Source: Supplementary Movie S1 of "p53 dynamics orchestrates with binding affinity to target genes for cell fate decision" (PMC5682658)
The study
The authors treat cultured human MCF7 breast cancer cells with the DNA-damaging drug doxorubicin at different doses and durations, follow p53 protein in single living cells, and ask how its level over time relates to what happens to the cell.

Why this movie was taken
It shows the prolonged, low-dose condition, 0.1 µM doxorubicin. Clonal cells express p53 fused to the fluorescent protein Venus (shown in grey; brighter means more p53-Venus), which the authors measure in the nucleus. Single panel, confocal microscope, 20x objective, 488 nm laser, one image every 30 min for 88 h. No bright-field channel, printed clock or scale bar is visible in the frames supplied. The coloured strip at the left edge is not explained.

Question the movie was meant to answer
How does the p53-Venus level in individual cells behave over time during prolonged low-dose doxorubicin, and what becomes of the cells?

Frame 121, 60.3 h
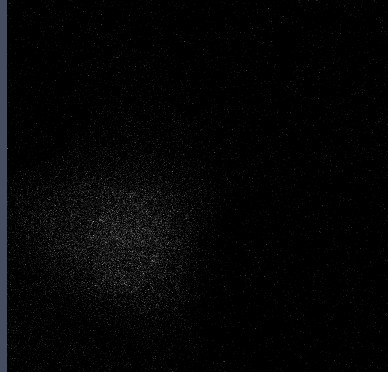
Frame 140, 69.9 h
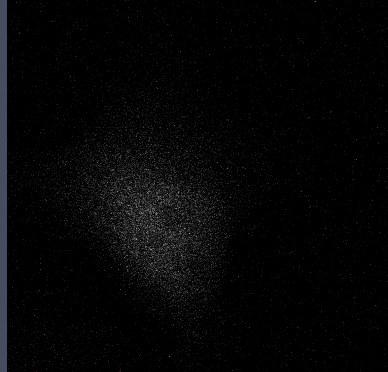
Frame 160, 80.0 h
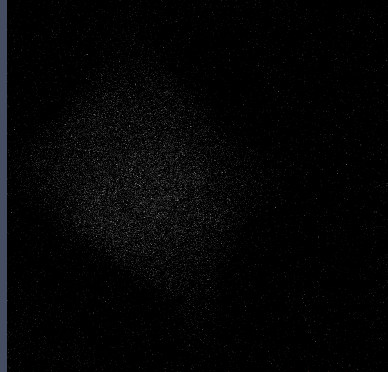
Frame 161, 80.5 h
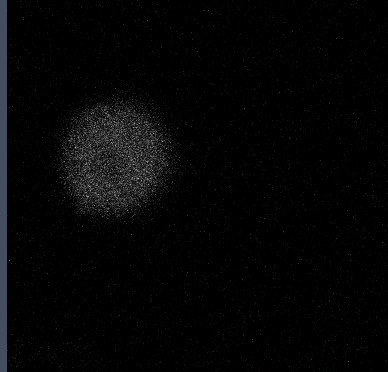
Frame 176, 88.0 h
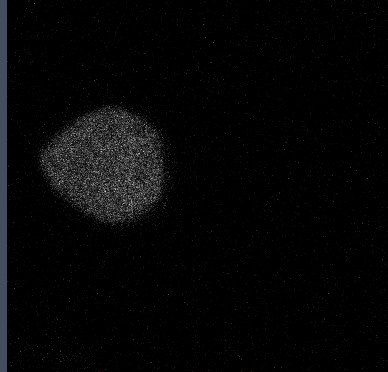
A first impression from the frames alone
Central cell collapses within 30 min into a sharp disc while keeping nearly all of its p53-Venus. Seen: at 80.0 h the cell is a broad, angular, dim sheet with no discernible nucleus. One frame later it is a crisp disc of about half the area, at one side of the former extent, with almost no signal outside it. The notes report that peak brightness more than doubles while total signal hardly changes. Inference: the same protein has gathered into a thicker, smaller body, so the jump is not a p53 pulse, yet a nuclear-mean trace would score it as one. Whole-cell rounding (mitotic entry, detachment, early death) fits the missing cytoplasm best. A nucleus returning to focus, or a new cell drifting over the old site, is still possible. It comes after more than three days of low-dose drug, late enough to be the fate decision the movie was meant to show.

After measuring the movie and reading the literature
One drug-treated cell balls up and looks brighter
In one cell after 80 hours of low-dose doxorubicin, p53 brightness jumped two and a half times within 30 minutes as the cell balled up, while the light summed over the image stayed level, so this one jump may be mostly a change of shape; a similar jump in a second cell did come with more light.

What cannot be tested comes first: this movie has one plane, no bright field, no nuclear marker and no focus log. It contains one informative event, in one cell.

At 80.0 h of 0.1 uM doxorubicin the central MCF7 cell of Movie S1 is a wide, angular, dim sheet; at 80.5 h it is a sharp disc. Its area falls to 0.41 and a nucleus-sized patch brightens 2.5-fold, the largest step of the movie. Over eight choices of window and background, total signal changes by x1.00 to x1.08, within a scatter of 9-11%. Counting only pixels inside an intensity mask gives a rise of 7-29%, because the sheet's faint margin is left out. So the first reader's observation is confirmed, with conservation known to about 10%.

The best reading is that the whole cell rounded up. Nuclei seen in focus earlier in this movie lie in a cytoplasmic haze of 15-27% of their brightness; around the disc it is 3% or less. The disc is larger than this cell's own early nucleus. A sheet becoming a ball with the same signal would look 2.4 times brighter in projection, if the optical section is deep, which I infer. Focus probably improved as well.

Other evidence narrows the claim. In Movie S3 a cell at high dose also turns abruptly into a sharp, bright body, but its total rises 1.8-fold and its area hardly changes. Shape alone does not explain that cell. In S1 the total itself climbs 35-41% over the next hours. A smaller event at frame 71 shows that brightness and area can change together here without rounding. S2, a survivor, shows no jump. The constant-total collapse is thus one of three movies.

It matters because the paper uses Movie S1 to show a 'terminal pulse', an abrupt surge of p53 enacting apoptosis, measured in the nucleus. It plots such steps, shows rounded cells at the bright time, and scores death by shrinkage. I opened all five figures and found no total-signal trace or rounding correction; supplementary images could not be shown. The blot shows p53 about two-fold at 24 h and again at 72 h, yet pro-apoptotic transcripts rise late and Nutlin-3 raises p53 gradually to high levels. Real accumulation therefore remains plausible.

Rounding at death of p53-reporter cells is known, reported with loss of fluorescence (PMC9724178). What is left is one example to check: plot total and mean Venus, aligned to bright-field rounding, in the authors' 118 cells.

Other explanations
1. A real rise of p53 (the paper's terminal pulse) as main cause of the step: about 25%. For: S3 total x1.8; later rise in S1; pro-apoptotic BAX and APAF1 mRNA climb late at 0.1 uM (Fig 4a); Nutlin-3 traces reach high levels gradually over 10-20 h, so high p53 without a one-frame collapse is real in these cells (Fig 3e). Against: S1 window total flat at the step; blot p53 about 2-fold at 24 h and again at 72 h without late surge, though population averages can hide single-cell steps. A thin optical plane could miss protein in a tall ball, so a concurrent rise is not excluded.
2. Focus gain during rounding, as contributor: likely and not separable.
3. An unchanged nucleus refocused: about 10%. For: diameter 96-111 px against a neighbour nucleus of 91-105 px, dark central spot, frame-71 event. Against: halo lost; spot 0.63-0.67 of median against nucleolus 0.29-0.43; own early nucleus 4,000-5,500 px, disc 7,700-9,800 px. S2 shows no jump at frame 161, but whether it shares the run is inference and general fluctuations are uncorrelated (r=-0.04).
4. Mitotic rounding: about 8%. No plate or division in 8 h, but later angular outline fits re-spreading.
5. Another cell landing: about 5%; the old one must vanish in the same interval.
6. Gain or display change: under 2%.

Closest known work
Nearest opened, PMC9724178 (Hanson and Batchelor 2022, passages): dying p53-reporter cells 'rounded up and lost fluorescence at the time of death'. Same: rounding at death, mean nuclear p53. Differs: fluorescence lost, not gained.
PMC5682658 (source, opened): the same kind of jump, read as a p53 surge.
PMC3702437 (Chen 2013, passages): mean nuclear p53-Venus, pulses give arrest and monotonic rise gives death; no terminal step in passages read.
PMC3537563 (passages): apoptotic HeLa cells recognised by rounding and detachment.
PMC11368818 (abstract only): projection and thickness bias fluorescence, in microbes.
Left as new: a single-cell example in which a terminal-type brightness step coincides with collapse at level in-plane total. Nine searches of open titles and abstracts found no paper re-examining the terminal pulse.

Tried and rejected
- Gain, saturation, duplicate frames: rejected.
- Conservation under 8 window and background choices: holds within scatter (x1.00-1.08); under intensity masks it does not (x1.07-1.29).
- S3 as a repeat of the same arithmetic: rejected; total x1.8, area unchanged. S3's halo was already low before its jump (0.05-0.07 against 0.006 after), so halo loss is less telling there.
- A rule of mean x>1.3 with area x<0.75 flags frames 71 and 161 in S1, none in S2 or S3. Frame 71 kept its halo and its total rose, so it is not rounding.
- Shared focus step with S2: none, but weak evidence.
- Terminal level against early pulses: in-focus nucleus 49-80 at frames 4-8, disc 43-59 late; not used, since focus and bleaching differ. The whole-movie disc trace is contaminated by the lower nucleus near frames 20-26.
- Matching the cell to Fig 1d: failed.
- Withdrawn from the first draft: the suggestion that the paper's terminal-pulse correlation with Annexin V is partly circular; one cell cannot carry it.

